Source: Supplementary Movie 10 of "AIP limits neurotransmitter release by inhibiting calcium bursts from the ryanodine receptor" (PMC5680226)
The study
The authors work on AIPR-1, the C. elegans counterpart of the human protein AIP, and on RYR-1, the worm's only ryanodine receptor (a calcium channel of the endoplasmic reticulum). They test what these proteins do in motor neurons and at neuromuscular synapses.

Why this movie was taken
It is one of a set of four calcium recordings (wild type, aipr-1 RNAi, ryr-1 RNAi, and both). Going by file order, this is the double knockdown, with RNAi against both genes driven only in A-type motor neurons. Young adult worms were glued down and spontaneous activity was filmed in the ventral nerve cord anterior to the vulva. Acetylcholine motor neurons express the calcium sensor GCaMP6f (green, brighter when calcium rises). Top: fluorescence image with an intensity scale (0 to 16383). Bottom: a plot of intensity against time, drawn as the movie runs; the measured region is not outlined. The recording lasts 2 min, acquired at 16 frames per second; the movie has fewer frames. Scale bar 2 µm.

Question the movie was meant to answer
How does calcium in an A-type motor neuron behave over two minutes when both genes are knocked down?

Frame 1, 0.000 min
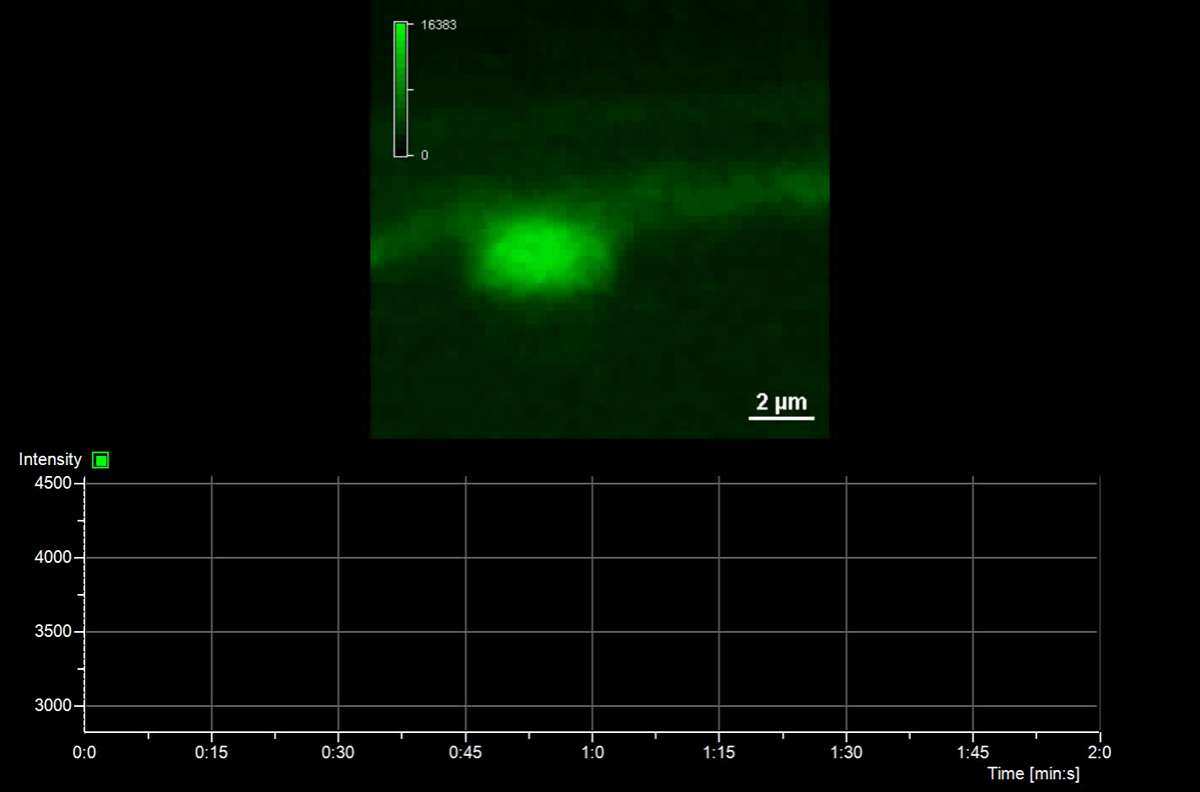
This is the cell body of a cholinergic motor neuron, presumably A-type, sitting against the ventral nerve cord of a glued worm. GCaMP6f fills the soma, about 4 µm long, and marks the fainter band of cholinergic neurites running past it along the cord. A-type neurons excite body-wall muscle for backward movement. From other work, they are driven by command interneurons such as AVA and can also generate rhythmic activity themselves. Depolarisation opens voltage-gated calcium channels, and RYR-1 can add calcium from the endoplasmic reticulum; pumps then clear the cytosol, so each bout of activity should appear as a rise and fall in GCaMP6f signal.

The experiment asks whether AIPR-1 controls this store release. If AIPR-1 acts by restraining or promoting RYR-1, removing both should look like removing RYR-1 alone; calcium events that remain would have to come from residual RYR-1 or other sources. Because the knockdown is confined to A-type neurons, changes would probably arise within these cells.

The soma is far brighter than the cord, but its thickness and sensor content contribute, so this does not establish high calcium. With the trace still empty, one frame cannot distinguish rest from a transient.

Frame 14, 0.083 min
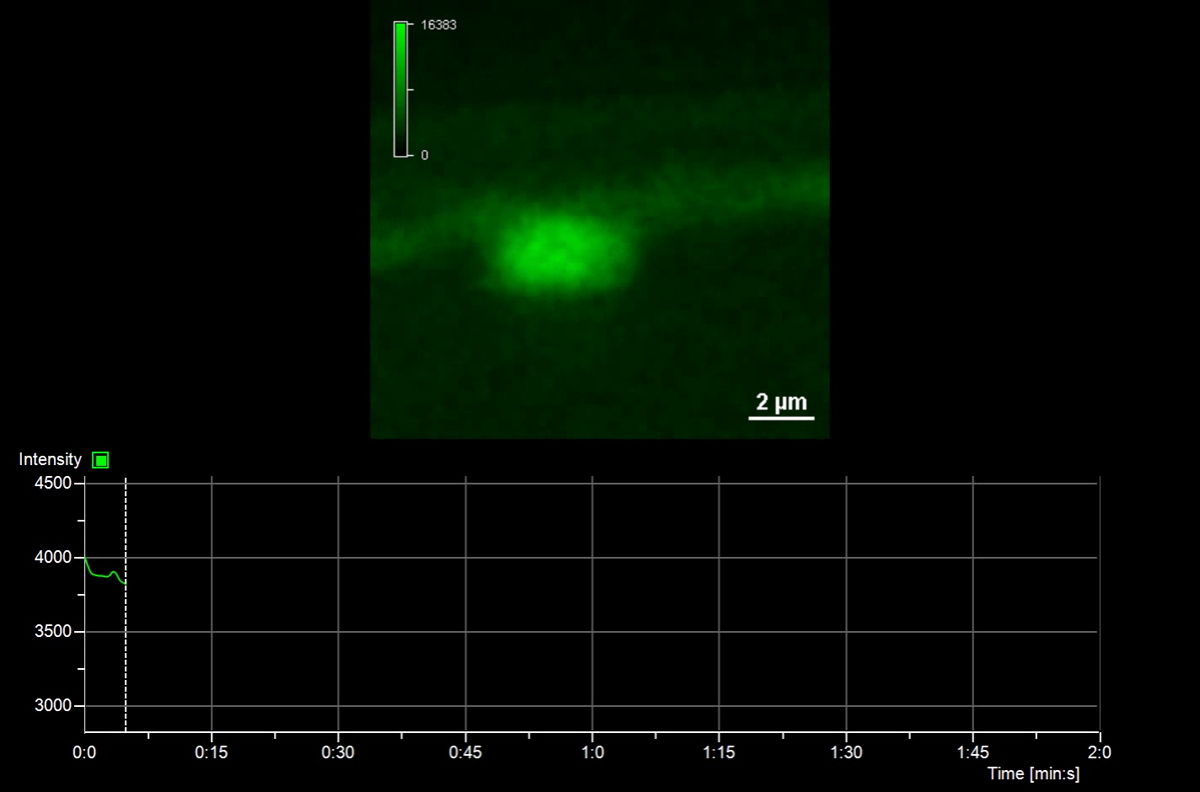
The neuron fires no clear calcium transient in these first five seconds. Its GCaMP6f signal starts near 4000, drops to about 3880 within the first second or so, holds there with one bump too small to count as an event, and ends near 3830, a total loss of roughly 4%. The trace probably includes background light, so this understates the change: above local background, the soma itself dims by about 9%. A burst of voltage-gated entry or store release would be expected to push the signal up sharply before pumps brought it down, and no such rise appears.

The quick initial drop could be the tail of calcium clearance from activity before recording began, but early bleaching of the sensor would look much the same. The soma also slides about 0.6 µm along the cord, probably as body-wall muscle strains against the glue. It dims even when followed as it moves, so sliding out of a fixed measured region is not the whole cause. Five seconds of quiet cannot yet be credited to the double knockdown, since a normal neuron may also pause between bouts.

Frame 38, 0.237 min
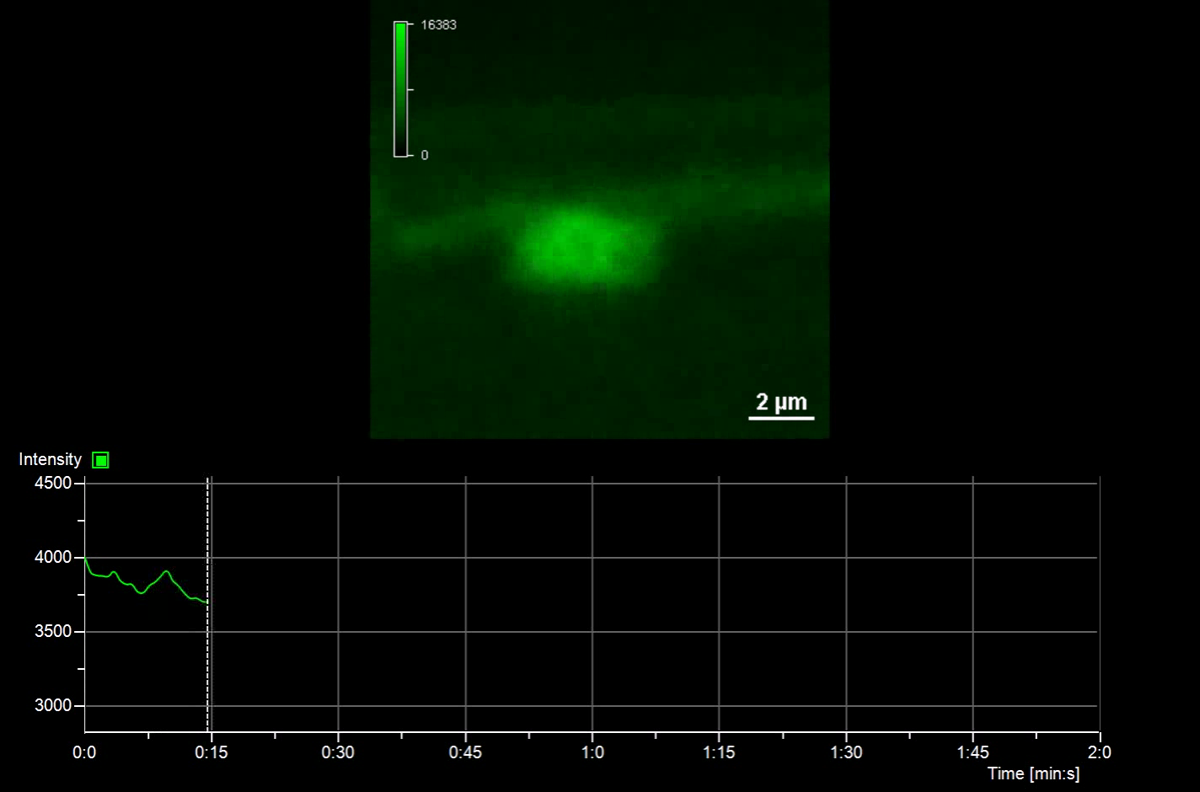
The neuron may have produced one weak, slow calcium rise, but still nothing like a strong transient. Its GCaMP6f signal dips to about 3760 near 7 s, climbs to about 3910 by 10 s, then falls to about 3700 by 14 s: a gain of only 4% over roughly three seconds.

Bleaching cannot raise the signal, and the climb is much slower than GCaMP6f itself responds, so if this is calcium, entry probably exceeded pumping only slightly for a few seconds. A weak graded depolarisation could do that, as could a little release through residual RYR-1; the trace cannot separate them.

The soma also creeps another 0.7 µm along the cord without reversing at the peak, so sliding alone does not neatly explain the rise and fall, though a small focus shift could. The trough after the swell lies below the one before it, so the slow decline continues, consistent with bleaching, movement or gradually falling calcium.

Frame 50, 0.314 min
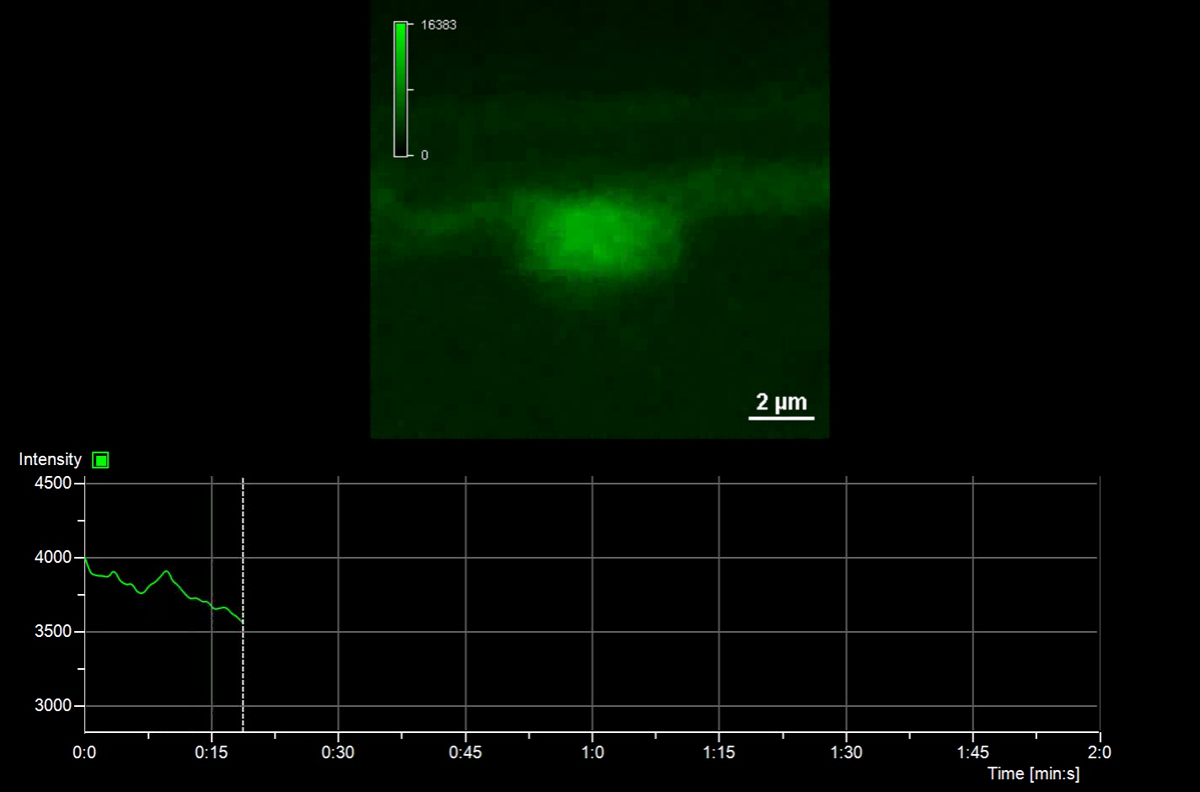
The neuron stays without a calcium transient, and its GCaMP6f signal reaches a new low. It eases from about 3700 to 3660, holds there between roughly 15 and 17 s, then drops faster to about 3560 by 19 s, around 11% below the start. That pause is too slight to count as calcium entry.

The uneven pace weakens steady bleaching as the whole explanation, because bleaching under constant light should slow rather than steepen. Cytosolic calcium may be falling as pumps extrude it or return it to the endoplasmic reticulum with little new entry, which would suit a neuron receiving less drive. Yet the soma and adjoining cord also shift together by about half a micrometre, probably from body-wall muscle pulling on the tissue, so a focus change could contribute.

Continued quiet is compatible with little store release when RYR-1 is depleted, but this cell alone cannot show that the knockdown causes it.

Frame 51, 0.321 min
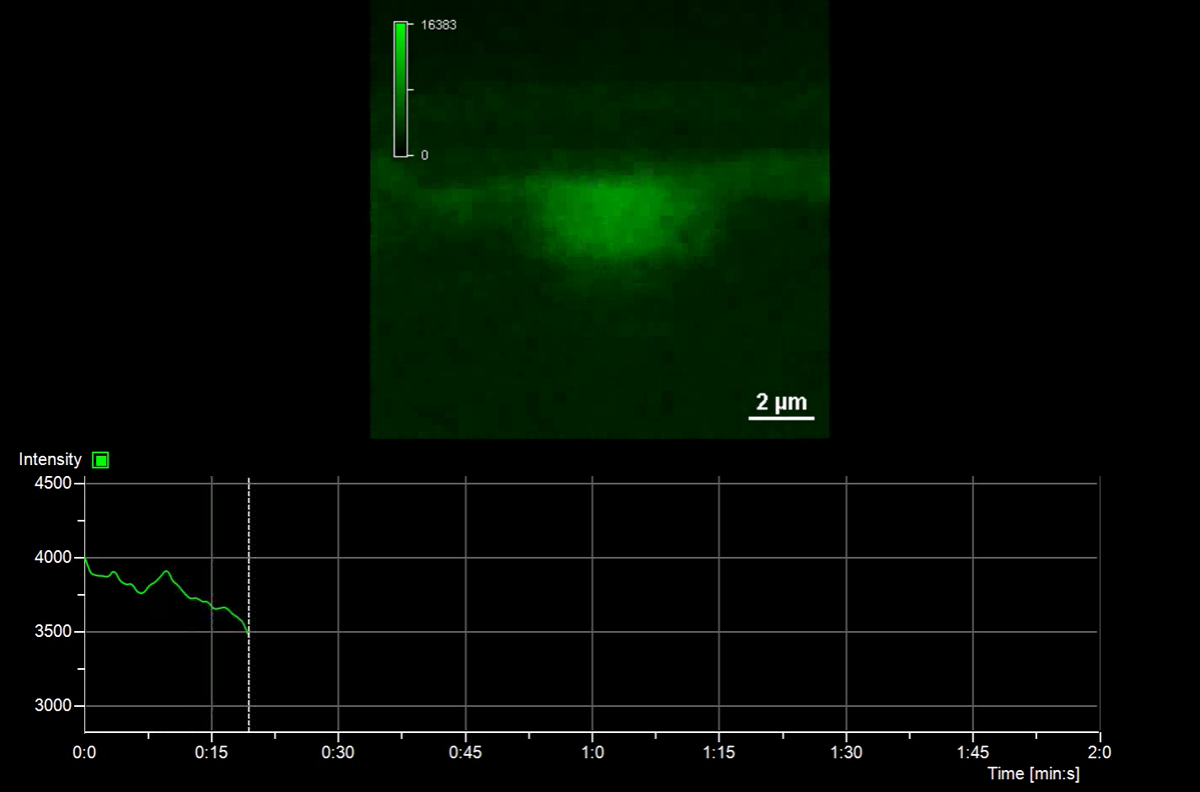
The worm's body jerks, carrying this neuron with it, and the neuron still shows no calcium rise. In about half a second the soma moves roughly 0.8 µm, partly along the cord and partly across it, and the neighbouring neurites shift too. That is far faster than the earlier creep, so body-wall muscle has probably contracted against the glue. Whether this neuron helped drive the contraction cannot be told, and its own GCaMP6f signal gives no sign that it did.

That signal falls from about 3560 to 3480 during the jerk, while the soma dims and its edges soften. GCaMP6f can report calcium clearance this quickly, but no transient came before to be cleared. Loss of focus, or the soma leaving a fixed measured region, explains the drop better. The steepening I noted just before 19 s may therefore have been the start of this movement rather than falling calcium, and it says little about RYR-1 or AIPR-1.

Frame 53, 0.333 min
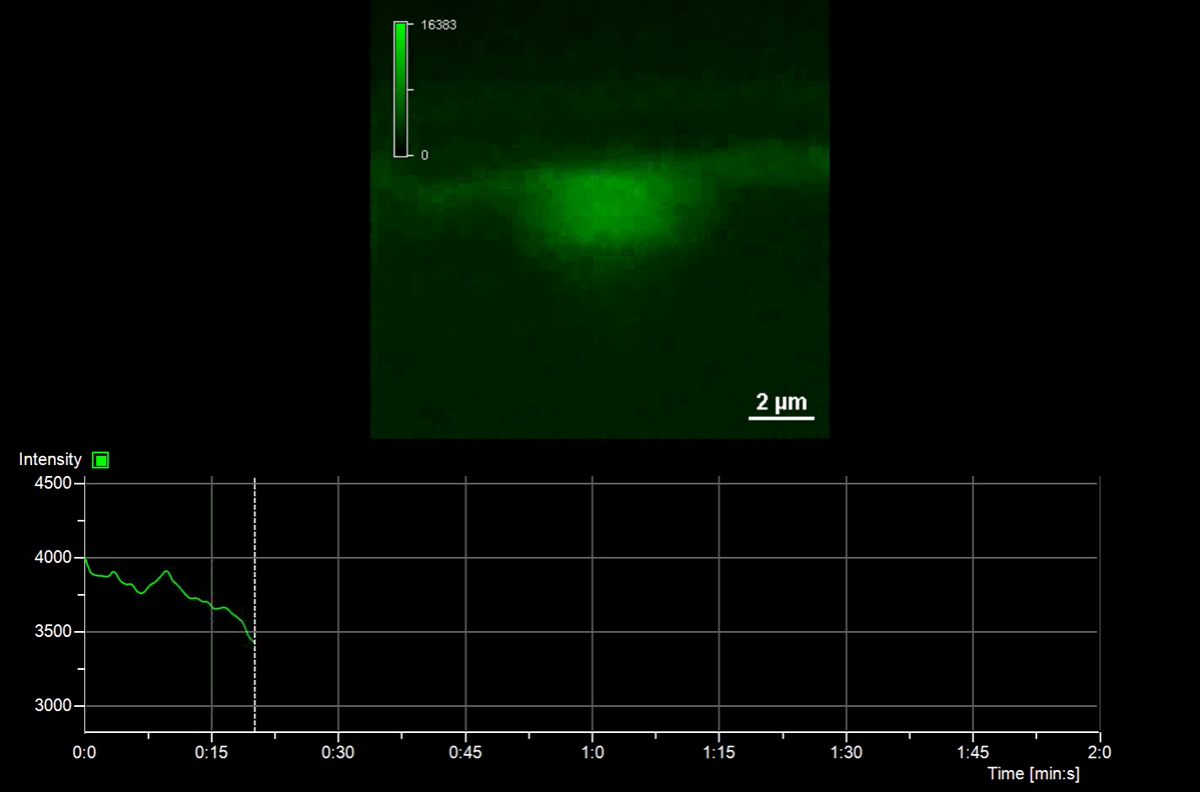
The neuron still fires no calcium transient, and the worm's body is still shifting it. The soma and the neurites on both sides move together by about 0.3 µm across the cord, with a little slip along it, so the tissue is being carried as a unit, probably by continuing body-wall muscle strain.

The GCaMP6f signal falls from about 3480 to 3430, roughly 14% below the start, but the descent is already easing. Over the same interval the soma's outline softens and tapers while the neurite band on one side looks more continuous, which suggests that the tissue has tilted or changed depth. This strengthens focus change as the explanation for the drop, though a small fall in calcium cannot be excluded.

If this contraction had come with strong excitation of this neuron, a sharp rise should probably have outweighed such a modest loss. None appears, but a weak rise could be hidden, so this interval does not test RYR-1 or AIPR-1.

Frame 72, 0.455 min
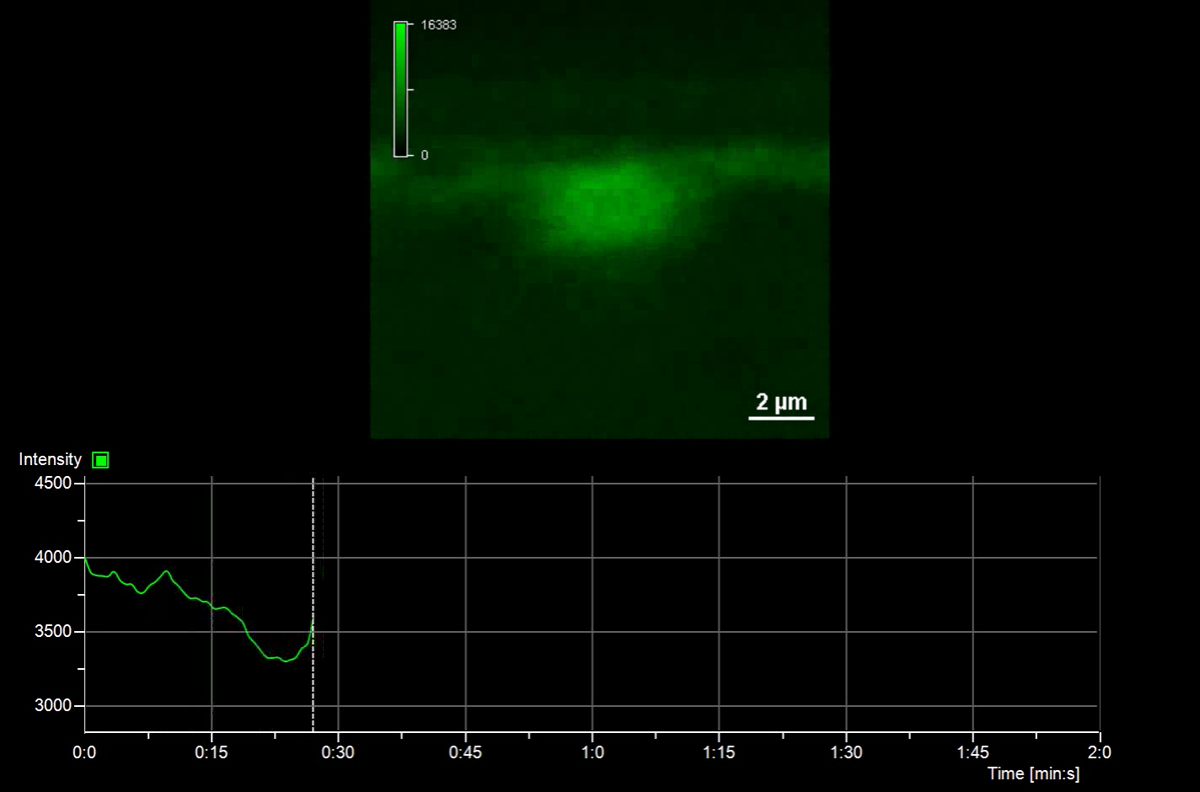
The neuron's signal turns upward, the largest rise so far, but it is still modest and may be only partly calcium. GCaMP6f falls to about 3330 by 22 s, bottoms near 3300 around 24 s, then climbs to about 3570 by 27 s, with the rise steepening at the end. That is a gain of roughly 8% from the floor, still below the starting level.

The early part of the climb comes while the soma holds nearly still, which would fit renewed calcium entry through voltage-gated channels as drive to the neuron returns, perhaps with some release through residual RYR-1. In the steeper last second, however, the soma's outline tightens, the haze beneath it fades and the neurite band beside it broadens, so the tissue is probably tilting or refocusing again.

Bleaching cannot reverse like this, so at least part of the earlier loss was recoverable, through movement or calcium. Whether the rise continues once the tissue settles should help separate the two.

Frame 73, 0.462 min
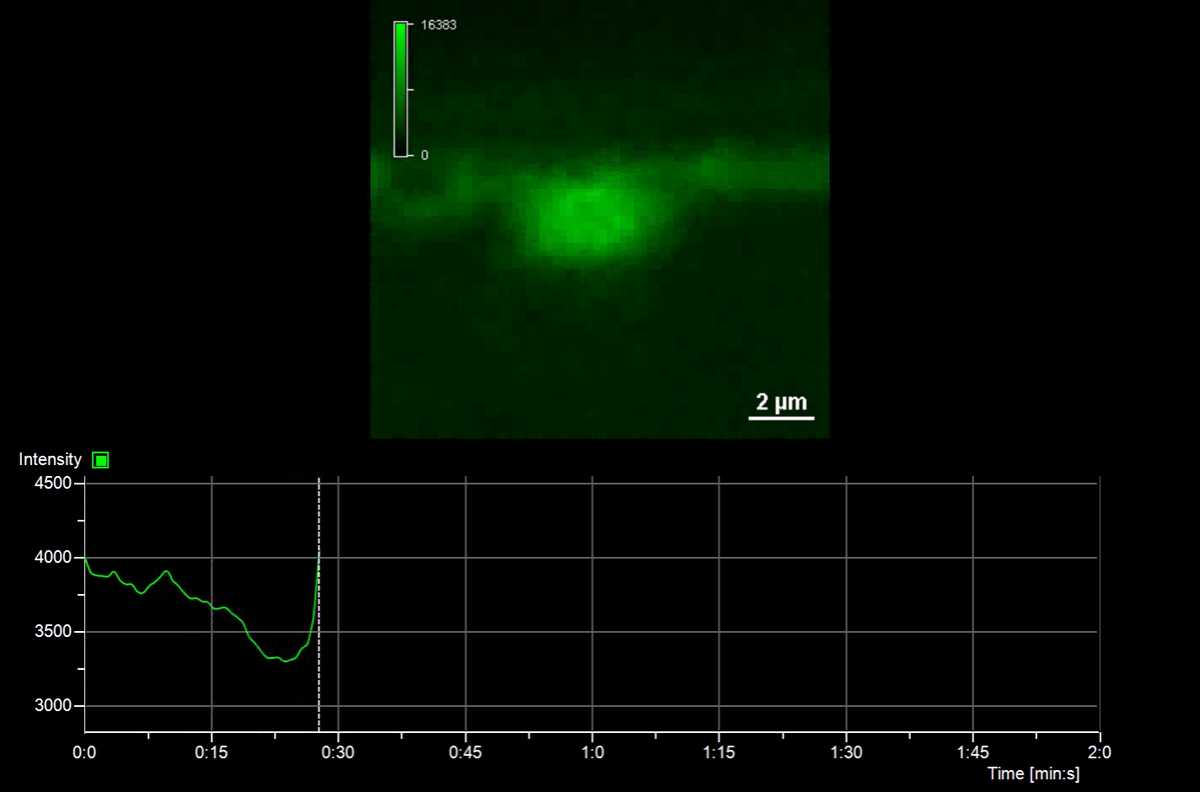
The neuron's GCaMP6f signal now shoots up, its fastest rise so far, but the body moves at the same moment, so a calcium transient is possible rather than proven. The signal climbs from about 3570 to 4000 in under half a second, roughly 12%, which only returns it to its starting level.

GCaMP6f can report a burst of voltage-gated calcium entry this quickly, and an active A-type neuron would excite body-wall muscle, so calcium and movement could belong to one motor event. The soma brightens by about a quarter above background, and the neurites on both sides brighten by a third or more, already passing their level at the start. A calcium rise in this neuron's own processes or in neighbouring cholinergic axons would do that.

Yet the soma is carried about 0.7 µm, along and across the cord, and its edges sharpen. The neurites also resolve into separate strands around a dark gap, perhaps an unlabelled neighbouring cell. Calcium could brighten these strands but would not sharpen them, so the tissue has also moved back towards focus, and how much of the gain that supplies is unknown.

A signal climbing well past 4000, or decaying while the soma stays sharp, would favour real calcium entry. Its source, including residual RYR-1, remains open.

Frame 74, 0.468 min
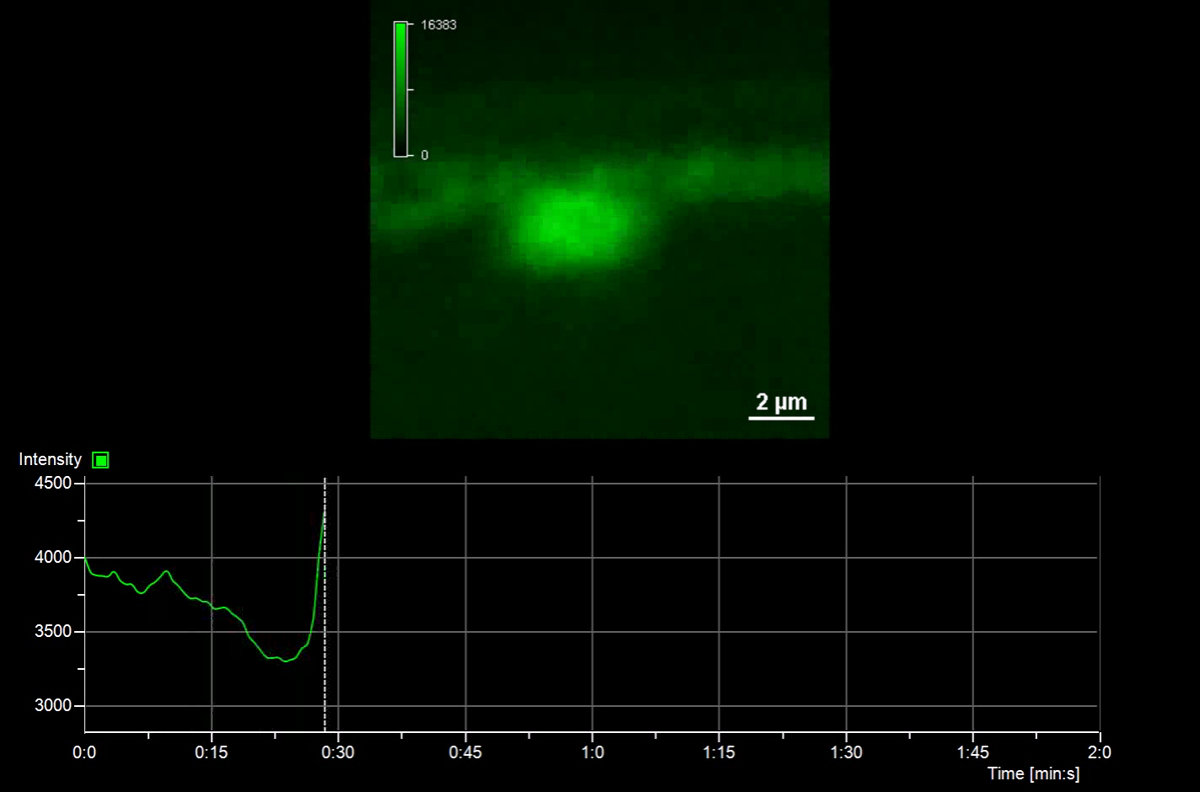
The neuron is now probably having a real calcium transient, and the neurites beside it share in it. The GCaMP6f signal passes its starting level for the first time, climbing from about 4000 to 4300 in less than half a second. That is roughly 30% above the floor near 24 s.

The soma brightens by about 15% above background, and the neurites on both sides brighten again, by roughly 10 to 20%. The soma has so far only regained its starting brightness, whereas the neurites are now some 40 to 60% brighter than they were then. The excess over the start therefore seems to lie in the cord processes, and the plotted signal probably takes some of them in. Calcium is most likely entering through voltage-gated channels as the neuron depolarises, with neighbouring cholinergic axons perhaps active at the same time; the band cannot be assigned to one cell. The soma is still carried about 0.5 µm, however, and the neurites may simply lie closer to focus, so movement may supply some of the gain.

If calcium is responsible, the double knockdown has not silenced this part of the cord. Voltage-gated entry could suffice, though residual RYR-1 release may add to it. The signal has not yet peaked, so clearance remains to be seen.

